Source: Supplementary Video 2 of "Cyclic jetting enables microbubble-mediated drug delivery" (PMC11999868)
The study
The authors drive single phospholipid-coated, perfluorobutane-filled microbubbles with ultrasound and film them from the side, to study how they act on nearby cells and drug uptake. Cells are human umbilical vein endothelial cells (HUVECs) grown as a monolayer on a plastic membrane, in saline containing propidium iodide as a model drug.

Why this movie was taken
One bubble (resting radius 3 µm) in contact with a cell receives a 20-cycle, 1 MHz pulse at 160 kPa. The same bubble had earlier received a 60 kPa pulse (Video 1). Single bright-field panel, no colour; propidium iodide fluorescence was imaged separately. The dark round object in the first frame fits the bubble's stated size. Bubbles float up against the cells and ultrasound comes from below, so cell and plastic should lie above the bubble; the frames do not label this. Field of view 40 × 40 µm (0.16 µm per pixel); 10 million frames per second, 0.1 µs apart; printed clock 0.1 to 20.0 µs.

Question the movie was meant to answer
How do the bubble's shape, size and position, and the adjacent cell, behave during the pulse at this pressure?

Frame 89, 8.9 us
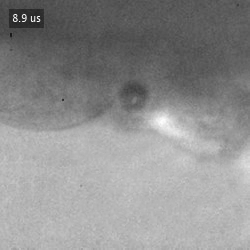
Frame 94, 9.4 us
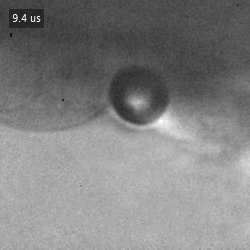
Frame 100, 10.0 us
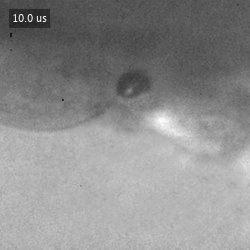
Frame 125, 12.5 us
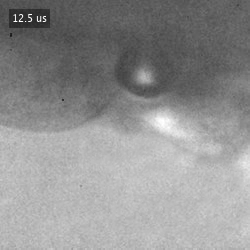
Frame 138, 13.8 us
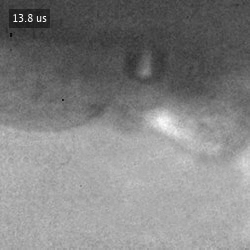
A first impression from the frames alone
Repeated inward folding from the fluid side: candidate cyclic jets aimed at the cell. Seen: a faint 10.9 us remnant is darkest toward the cell and paler, tapering toward the fluid. Narrow light streaks lie inside small gas at 12.0 us and in compressing gas at 13.8 us. The notes add a crescent-like cap at 9.9 us, a dark band splitting the core at 11.1 us and paired flanks at 12.9 us. Established: one-sided inward folding can focus fluid into a jet that loads a small patch of a nearby surface. Inference: at only 160 kPa, the bubble may jet in several successive cycles and survive, acting as a repeated micro-needle instead of bursting once. No tip or pierced wall is resolved, and transmitted light explains many cores.

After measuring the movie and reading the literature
Bubble folds inward repeatedly, as paper already reports
In this one film an ultrasound-driven bubble pressed against a cell looks lopsided, paler on its fluid side, at several successive collapses and survives, which matches the repeated jetting that the source paper already reports and marks on this film, while the later light streak is probably just light passing through a stretched bubble.

The first reader saw a collapsing bubble that seemed to fold in from its fluid side, cycle after cycle, and guessed at repeated jets aimed at the cell. What this film cannot show comes first. No jet tip or pierced wall is resolved, no optical model was run, and the asymmetry test below was not run on a jet-free bubble.

The collapse repeats every ten frames, as a 1 MHz drive requires, with no repeated frames. Against a fixed late background, the gas is paler on the fluid side in four of five scored collapses between 7.9 and 11.9 us; the one at 10.9 us is marginal and the last is null. A second index with a sliding background agrees at 9.9 us but not at 8.9 us, so the size of the effect depends on method. By eye, the cap at 9.9 us, the off-centre spot at 10.0, the split core at 11.1 and the narrow core at 12.0 us are there; the flanks at 12.9 us are faint. The rebound outline reverses its tilt once, between two cycles. That would suit a half-frequency shape mode but does not establish one.

The streak at 13.8 us is a separate matter. A core at least 1.5 times taller than wide appears just before collapse in seven of seven late cycles, usually developing from the ordinary bright centre. An intact, stretched bubble in Video 3 looks alike. One rebound frame is elongated too, so timing alone does not settle it, but light through stretched gas is the simpler reading.

By eye, three of three other cell movies show lopsided or folded collapses: weakly in Video 1, strongly in Video 15, and in Video 3, which later sheds a small bubble. The index did not confirm a fluid-side deficit in Videos 1 or 15. Video 10 shows jet-like structure on gel; Video 14, driven far harder, jets and fragments.

None of this is new. Figure 1d places 'Jet' arrows on this movie at 10.0, 11.0 and 12.0 us, Figure 2 marks six successive jets, and the text says they hammer the cell at each compression. The authors attribute them to surface instability, report jets in all 19 sonoporated cases, and concede that crossing takes one frame. An earlier study filmed repeated microbubble jetting without cells at higher pressure.

The folding, then, is partly confirmed; the jet, its impact and its cause rest on the paper, not on these pixels.

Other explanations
1. Transmitted light through an intact stretched bubble. For: streak of H/W 1.5 or more in 7 of 7 late cycles, usually developing from the ordinary bright core; Video 3 frame 120 has a similar long core in an intact bubble, by eye. Against: frame 132 is elongated in rebound, ratio did not rise in 2 of 7 cycles, no ray tracing done; does not readily explain the split core at 11.1 us. About 70% for 13.8 us, about 10-15% for 9.9-12.0 us on all evidence.
2. Motion blur or uneven background. For: segmented centre moves from y 92 to 84 over frames 98-100; the asymmetry changes with background method; exposure is not given in the passages read. Against: off-centre, tilted cores persist for several rebound frames. Likely contributes; about 10-15% as whole cause on all evidence, more from the asymmetry alone.
3. Pressure-gradient jet repeated by the plastic wall. For: the substrate impulse exceeds that of ultrasound and may favour jets toward it. Against: the paper reports jets on thick gel too, and Video 14's inertial jet fragments the bubble. This film cannot separate it from shape-mode jetting; about 15% as main driver of any jets.
4. Repeated frames or display fault: no duplicates. Under 2%.

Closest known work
Nearest: PMC11999868 (opened; the source). Same bubble, same frames to 12 us, same direction, repetition and survival, with 'Jet' arrows. Left over: only frames after 12 us (12.9 and 13.8 us), which are faint and better explained by optics, so nothing is claimed as new.
PMC6863384 (opened): coated microbubbles at 200 kHz, 0.7-1.5 MPa; repeated jetting between quasi-spherical re-inflations, with sudden translation. Same: jets repeat along the ultrasound. Differs: no cells, lower frequency, higher pressure, pressure-gradient driver.
PMC13028647 (not opened, opening seen): surface modes and cleavage of 25-82.5 um air bubbles at 16.6 kHz; related instability, no cells.

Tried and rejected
The sliding-background asymmetry index depends on local brightness and partly disagrees with the fixed late-frame background; both are reported. The fixed background has its own limit: the bubble and cell move, and frame 76 gives -0.100. Radii from the first threshold include background early and fail after frame 129, so are not used. The automatic core shape picked the wrong object at 102, 118, 131, 139 and 149 and those are ignored. The first Video 15 crop missed the bubble and was redone. Not run: optical modelling, and the fixed-background test on Videos 1, 3, 10 and 15.

